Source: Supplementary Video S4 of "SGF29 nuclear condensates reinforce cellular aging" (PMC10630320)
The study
The authors ask whether SGF29, a subunit of the SAGA transcriptional coactivator complex that reads histone H3K4me3, can undergo phase separation, and whether this matters for senescence in human mesenchymal progenitor cells and fibroblasts.

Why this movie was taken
It belongs to the cell-free tests of the protein's physical behaviour. There are no cells. His-tagged full-length human SGF29, made in bacteria and purified, is filmed in solution. The round bodies are what the authors call SGF29 droplets. The image looks like transmitted light, with no fluorescent marker; the paper uses DIC for related assays but does not state the optics for this movie. Protein, salt and PEG-4000 concentrations are also not given for it. Single panel with black side borders; the printed clock runs from 0 to 9 s. Scale bar 50 µm (visible in the last frame).

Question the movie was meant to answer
How do droplets of purified SGF29 behave over several seconds, including neighbouring ones, and what does this suggest about their physical state?

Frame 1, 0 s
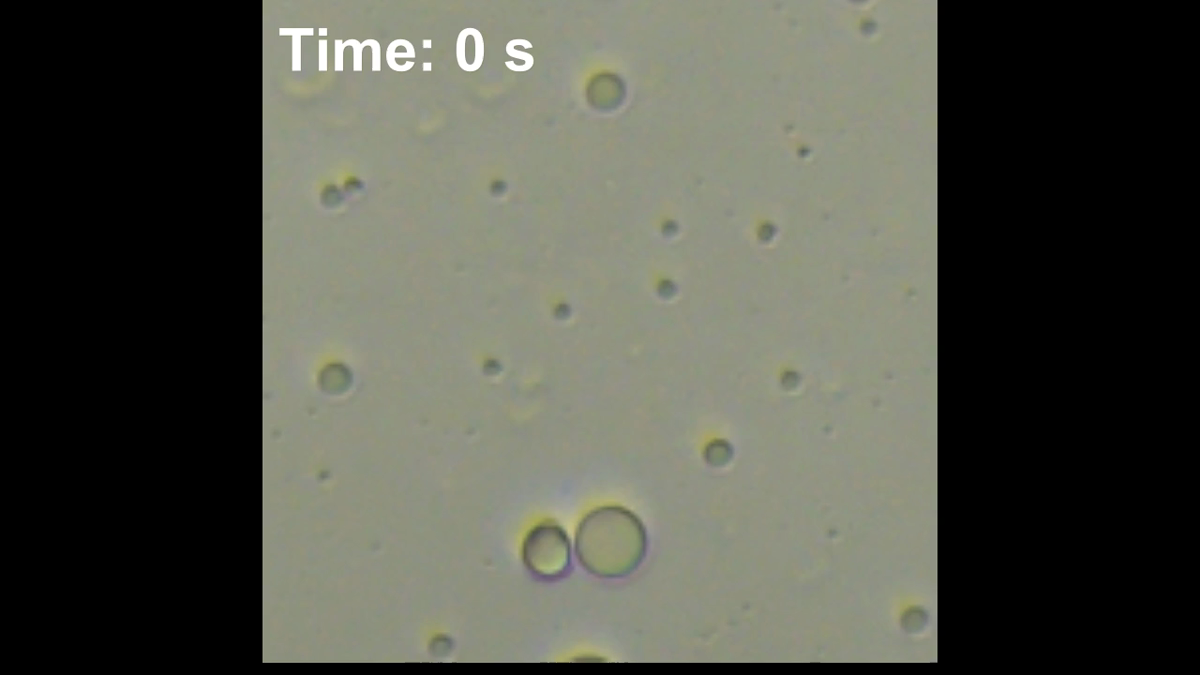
Purified SGF29 has already separated into protein-rich droplets within a more dilute solution. In cells, this SAGA subunit uses its tandem Tudor domain to read H3K4me3 and help bring the complex to chromatin. Here there is no chromatin, no other SAGA subunit and no cell, so any condensation must come from SGF29 itself in this buffer, possibly helped by a crowder such as PEG. In other condensing proteins, many weak contacts, often through disordered segments, hold molecules together while letting them exchange partners.

The dense phase is visible without a label, presumably because concentrated protein refracts light differently from its surroundings. Most bodies are round and smooth-edged over a wide range of sizes, as expected when interfacial tension minimises surface area; irregular aggregates would look rougher. Yet roundness alone cannot separate a liquid from a gel that set after rounding up.

Neighbours offer the stronger test: liquid droplets that touch should join and relax into one sphere, whereas hardened ones should stick without rounding. The two large droplets lie almost against each other but keep separate outlines, the smaller being slightly elongated, for a reason one frame cannot settle. A small pair elsewhere is also close together. No fusion has yet been seen.

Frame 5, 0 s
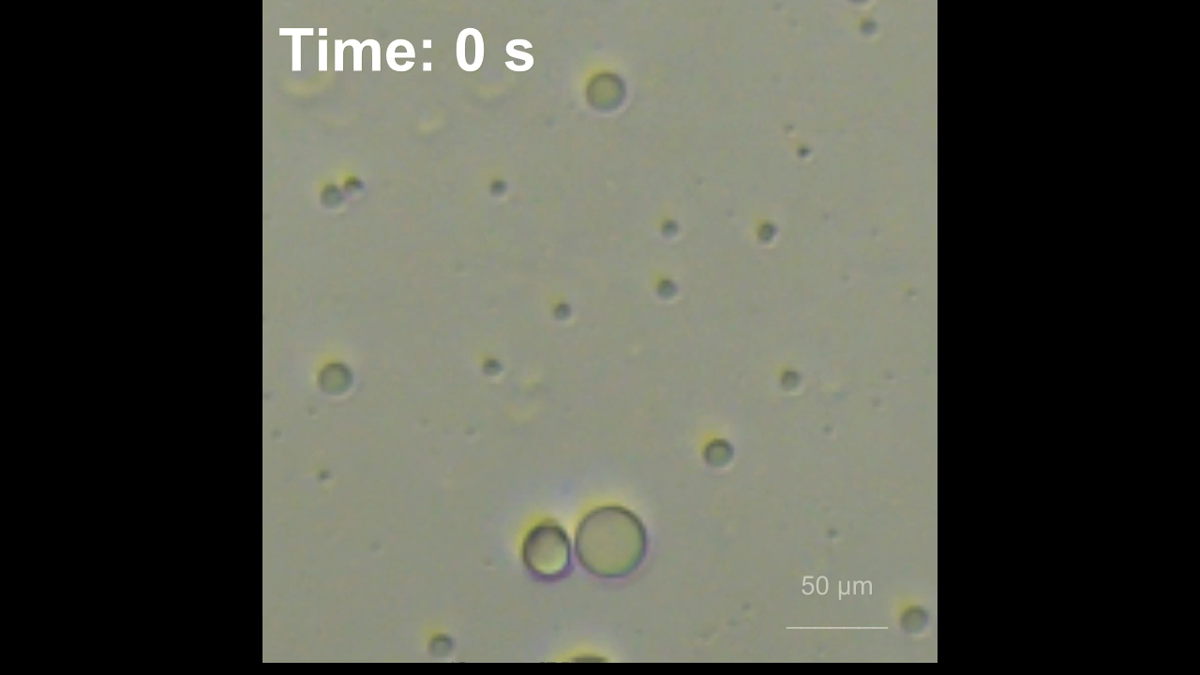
The SGF29 droplets show nothing new, because the same picture is still on screen: even the faintest, loosest specks hold exactly the same places. The two large neighbours keep their separate outlines, but this stillness says nothing either way about how fluid the dense phase is. Droplets can merge only once the thin layer of dilute solution between them drains and their surfaces meet, and that may not have happened here.

The scale bar now gives sizes: about 36 µm across for the largest droplet, roughly 29 by 27 µm for its neighbour, 15 to 20 µm for a few others and about 10 µm for many of the smaller ones. The largest is wider than the hMPC nucleus filmed in another movie of the study (about 27 by 16 µm), where EGFP-SGF29 condensates are only about 1 µm across. These droplets therefore report what concentrated SGF29 can do in this buffer, not the size of any assembly in cells. They probably grew by earlier merging or by taking up protein from solution, but that was not filmed.

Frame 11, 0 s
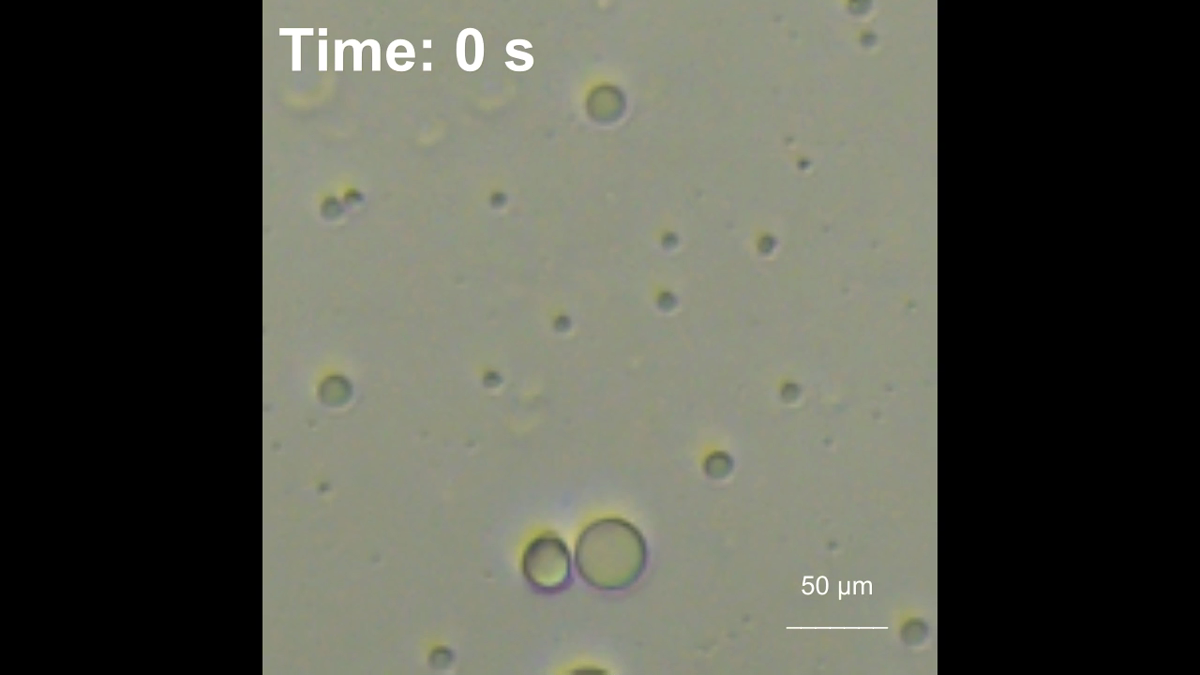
The SGF29 droplets are still not merging or changing shape, and again the movie gives no new information about them. They all shift together by the same distance, large and small alike, as the lower border of the picture disappears. Even the faint loose specks move exactly with the rest, so this is the same picture reframed rather than flow or attraction. The two large neighbours and the small close pair remain separate bodies.

The smaller large droplet is still drawn slightly elongated. A free liquid droplet should relax to a sphere at a rate set by surface tension against internal viscosity. But because no new moment has been recorded, the persistence of this shape cannot be read as slow relaxation. It may be a viscous liquid still rounding, a gel, or a droplet held out of round by contact with the glass or its neighbour. The material state remains undecided.

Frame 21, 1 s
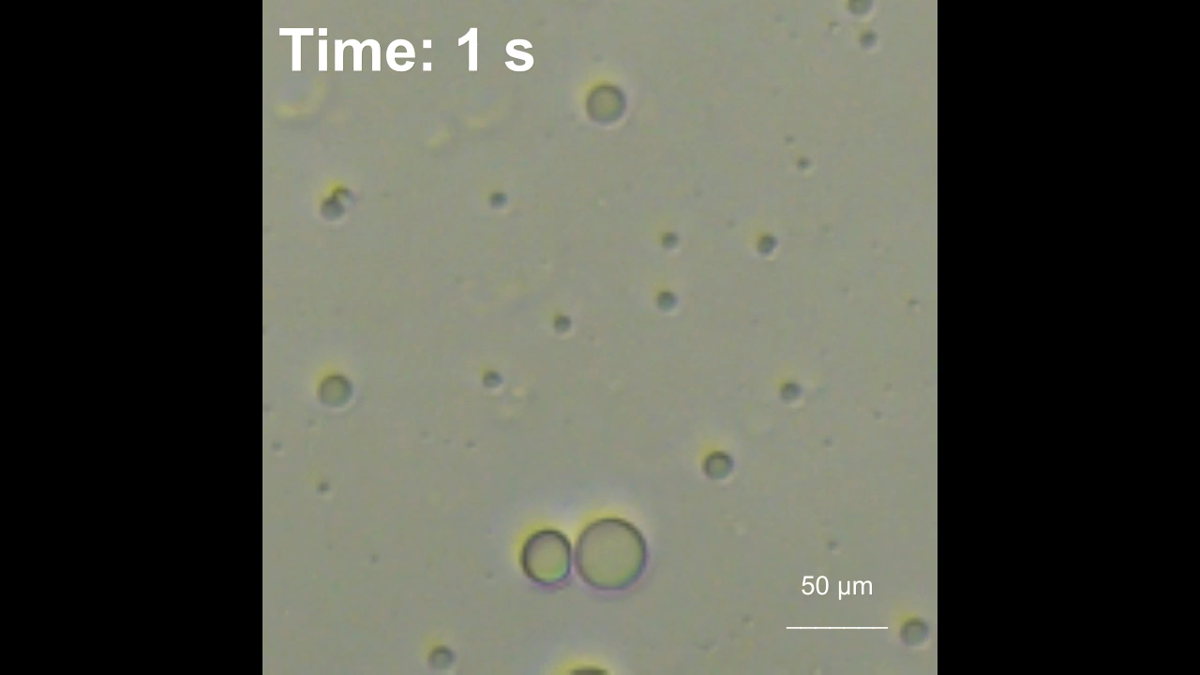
The SGF29 droplets now show their first real changes, within about a second. In the small close pair, one droplet has moved about 5 µm toward the other, so their outlines touch or overlap, though they are not yet one sphere. Its partner stays put, and so do most in-focus droplets, probably because they rest on the glass. Diffusion would carry a body this size well under a micrometre in that time, so local flow or settling more likely moved it. Its altered focus suggests a change of height, meaning the overlap need not be contact.

The smaller of the two large neighbours has shifted bodily by about 3.5 µm along the flank of the largest, keeping the same centre-to-centre distance of about 31 µm, while the largest is unchanged. Its rim has become more even, but it is not clearly rounder. It may have slid or rolled around its neighbour, or come up to the same height and so into better focus. Neither tells a liquid from a gel, and these two have not merged.

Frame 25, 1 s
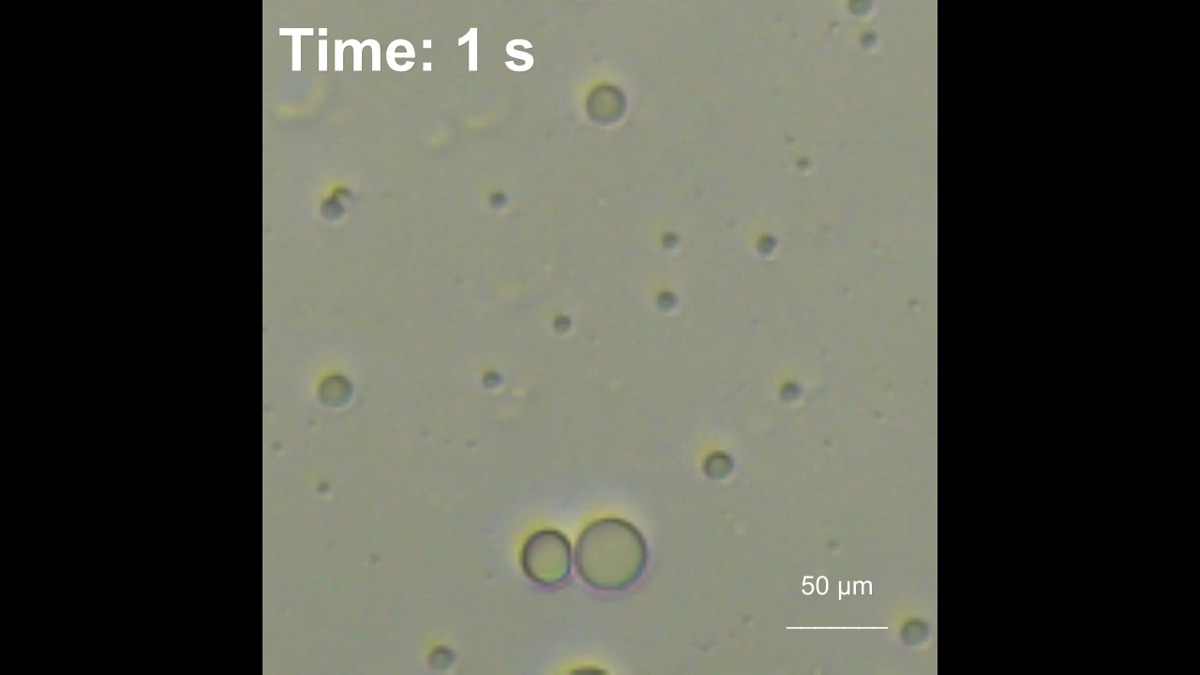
The SGF29 droplets show nothing new here, because the same picture is still on screen: every faint, loose speck keeps its exact place. The small pair keeps a notched, two-part outline. Whether its members are about to join, lie at different heights or are still separated by a thin film of dilute solution cannot be told until a new picture appears.

The smaller of the two large neighbours is drawn as before, with a free outline of about 28 by 27 µm and a flatter side toward the largest droplet. A narrow gap or boundary still separates them. The lack of change is not a pause in relaxation and carries no information about viscosity or stiffness, so the question of liquid against gel stands where it was.

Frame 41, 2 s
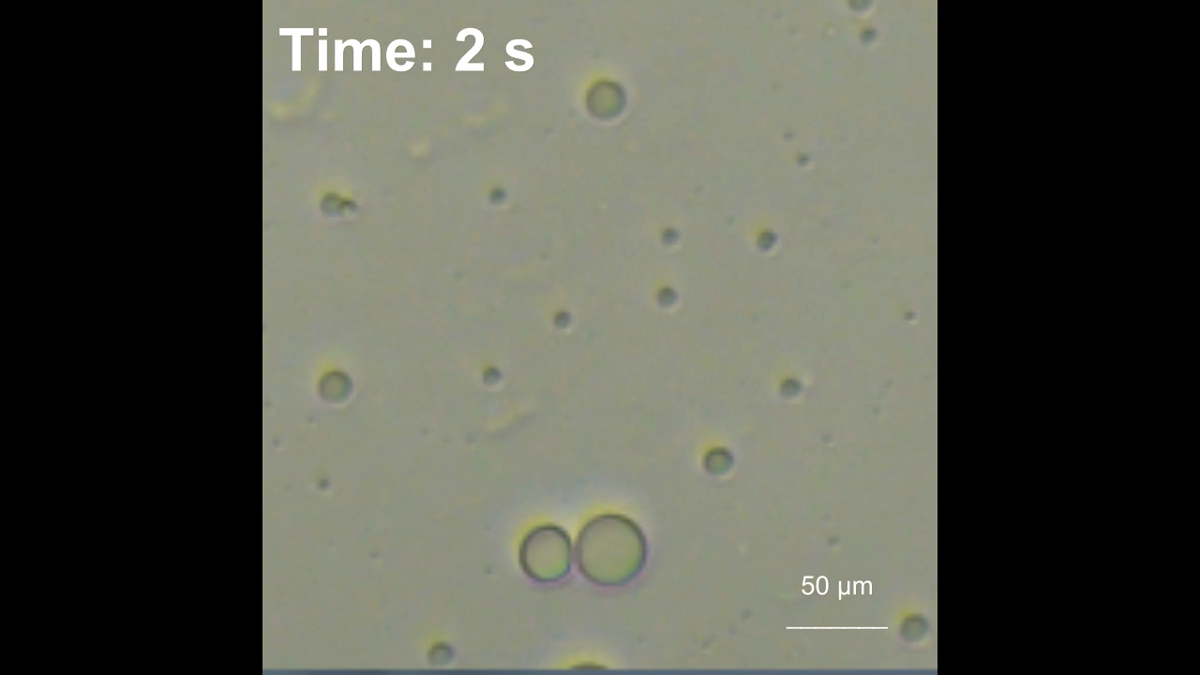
The mobile SGF29 droplet of the small pair has swung around its stationary partner without merging. It has passed from one side to another, about 8 µm in roughly a second, yet the pair measures almost the same from end to end as before, about 18 to 19 µm. Keeping that separation while turning is what a droplet sliding around its partner's surface would do, so contact is plausible, though a body passing at another height is not excluded. A few faint or small bodies elsewhere also drift, while most in-focus droplets stay put apart from a shared framing shift. Local flow therefore probably carries the unattached bodies past those resting on the glass.

The smaller of the two large neighbours is slightly broader and taller, by about 1 µm each way, while the largest is unchanged. It may be taking in an overlapping droplet, spreading on the glass or changing height; no incoming droplet is visible. Its side facing the largest looks flattened, but a boundary persists, so these two have still not fused.

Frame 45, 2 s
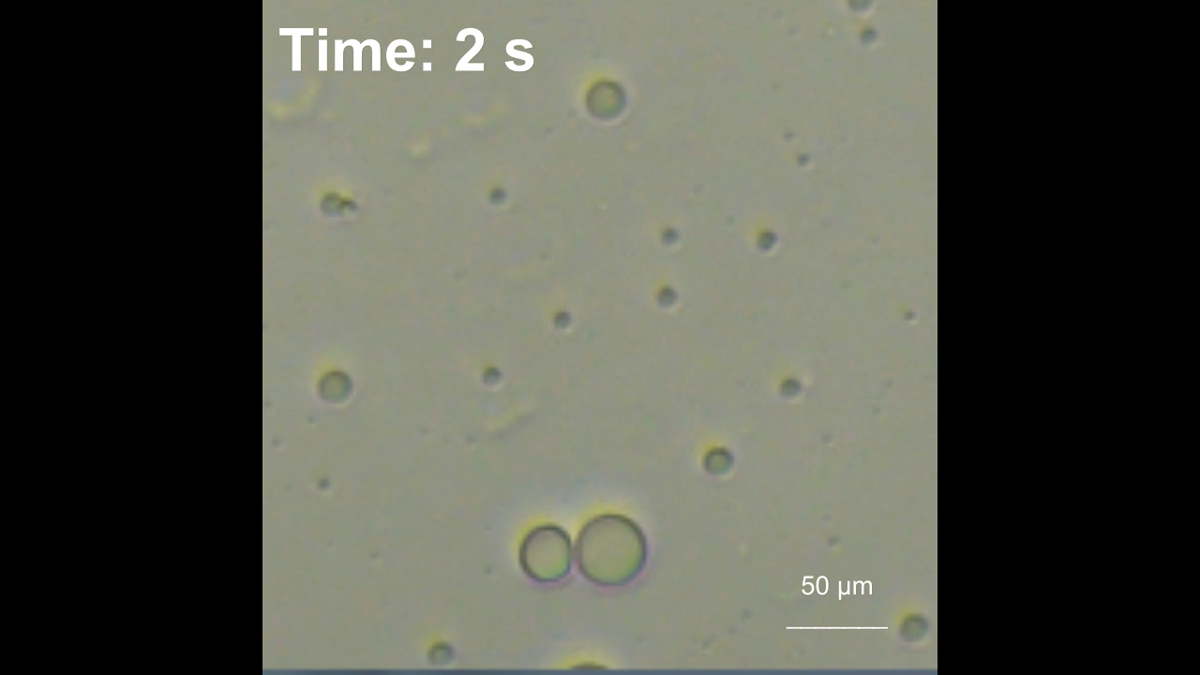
The SGF29 droplets show nothing new in this interval, because the same picture is still on screen: the drifting small bodies hold exactly the places they had just reached. The mobile member of the small pair still lies beside its partner, with a notched outline and no widening neck. The two large neighbours keep separate rims with a narrow boundary between them, and the smaller keeps a free outline of about 29 by 28 µm.

This stillness should not be read as flow easing, spreading stopping or fusion being blocked. If the small pair is in contact and liquid, the next new picture should show a widening neck or a single body; if the two lie at different heights or are stiff, they should stay distinct. The balance between viscous liquid and gel does not shift.

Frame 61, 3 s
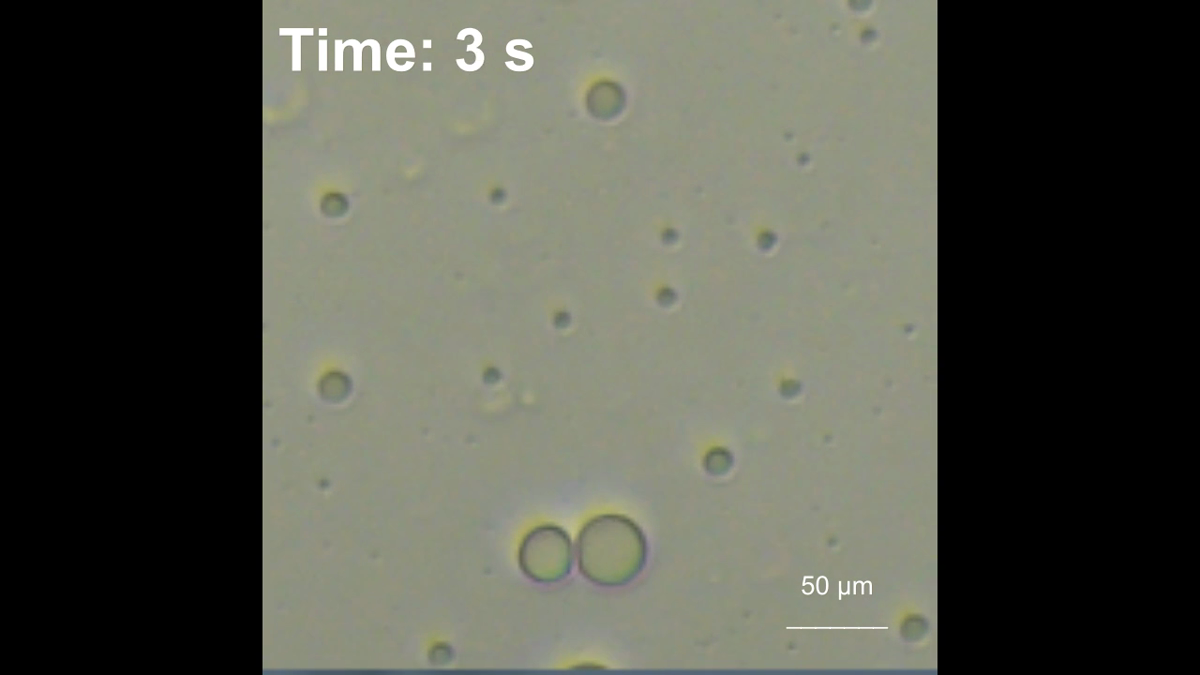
The two small SGF29 droplets have most likely fused: the notched pair is now one round body, and no separate partner is visible nearby. It is about 14 µm across, against roughly 12 µm for the stationary droplet before, and its centre has shifted slightly toward the former partner, as expected if their volumes combined. The joining itself is not resolved, but it took no more than about a second. Once the film between them ruptured, surface tension probably pulled the protein through a widening neck into a sphere, which requires molecules that can rearrange. A set gel would keep the notch. This is the strongest evidence so far for a liquid state, although one droplet lying directly over the other is not fully excluded.

The mobile droplet was probably delivered into contact by flow and slid around its partner before the film gave way.

The smaller of the two large neighbours has widened a little more, by about half a micrometre, but a boundary with the largest persists. Closeness alone does not ensure fusion; an undrained film or different heights could explain the delay.

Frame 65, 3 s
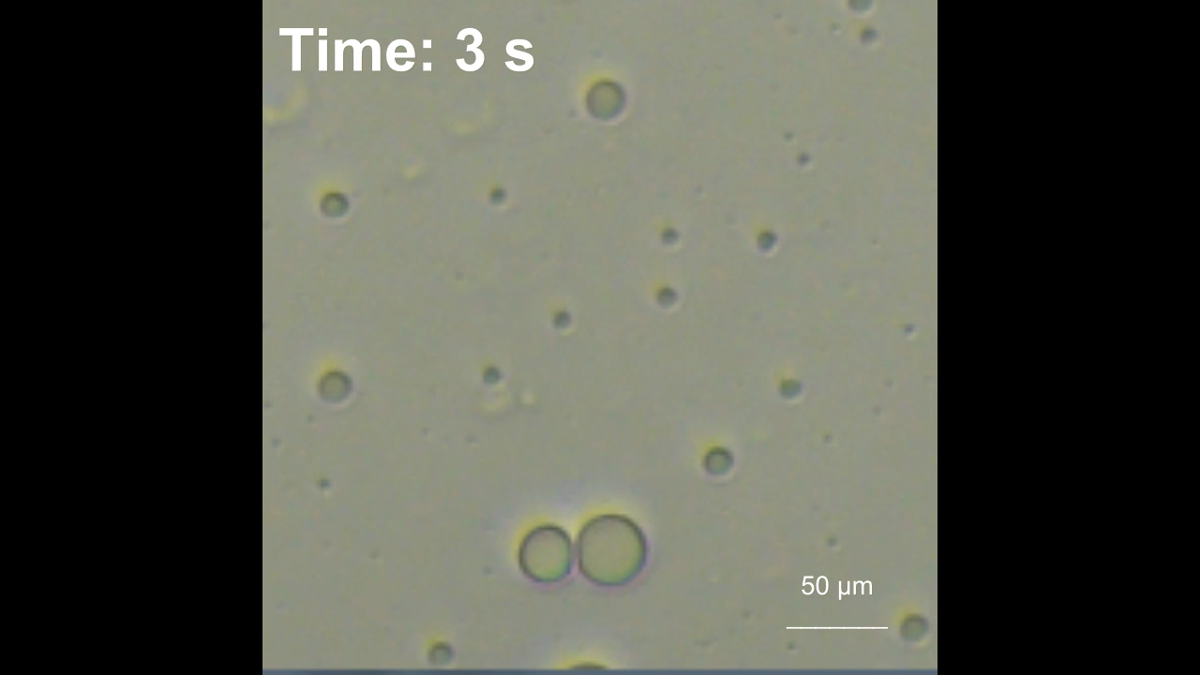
The SGF29 droplets show nothing new, because the same picture is still on screen: the loose small bodies hold exactly the places they had a moment ago. The body formed from the small pair is therefore bound to stay round with no partner in sight, and this adds nothing to the case for fusion. The next new picture will test it, since a droplet merely hidden above or below should sooner or later drift clear, whereas a completed fusion should leave one sphere with no further shape change to drive.

The two large neighbours keep their narrow boundary. If they are as liquid as the small pair appears to be, what holds them apart is probably a film of dilute solution still draining, or pinning to the glass, rather than stiffness of the protein inside. That remains a guess until they either merge or separate.

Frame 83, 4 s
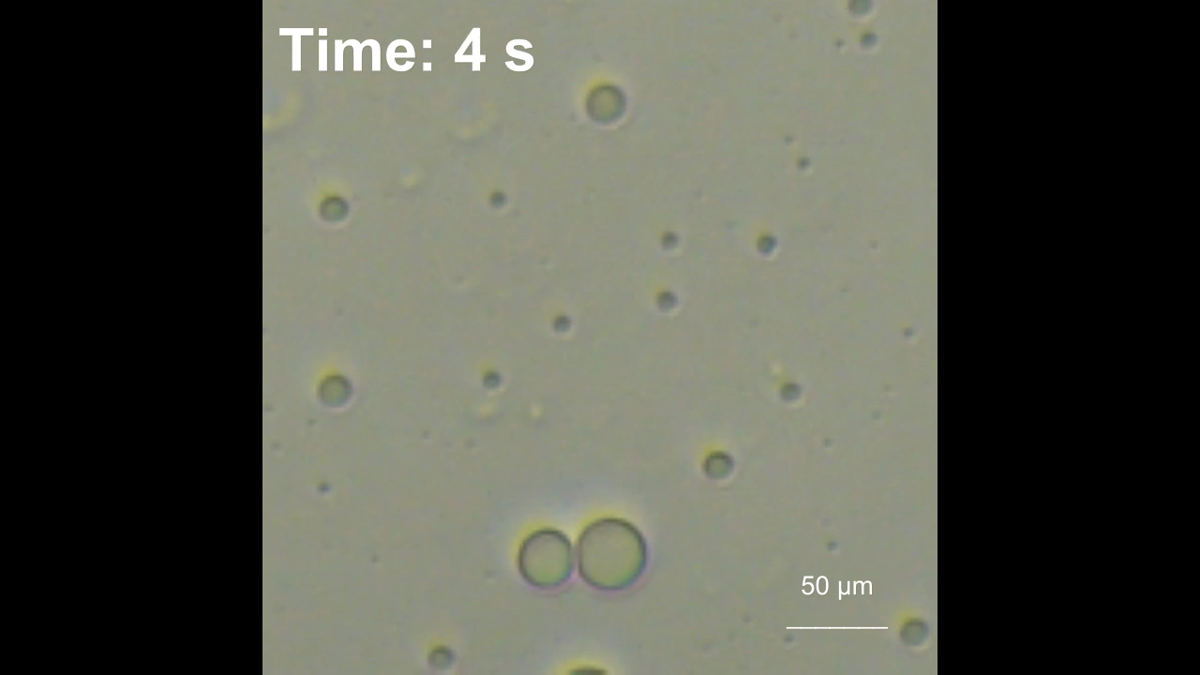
The in-focus SGF29 droplets neither fuse nor change shape; they only shift together with the framing. The loose, mostly out-of-focus bodies are moving again, however, by several micrometres and not all in the same direction. The solution is probably stirred unevenly, with weaker drift near the glass.

One faint body that seemed to overlap the edge of a roughly 11 µm droplet now lies apart from it, and that droplet keeps a compact outline. They probably passed at different heights, so apparent overlap in this view does not guarantee contact.

The droplet formed from the small pair stays round, and no partner emerges although unattached bodies are drifting again. That modestly strengthens the fusion reading, though a hidden droplet resting on either glass surface would also stay put. The two large neighbours keep their boundary and shapes, so closeness has still not led them to merge. A persistent film or pinning remains a plausible explanation, but a height difference or slow, viscous protein could also explain it.

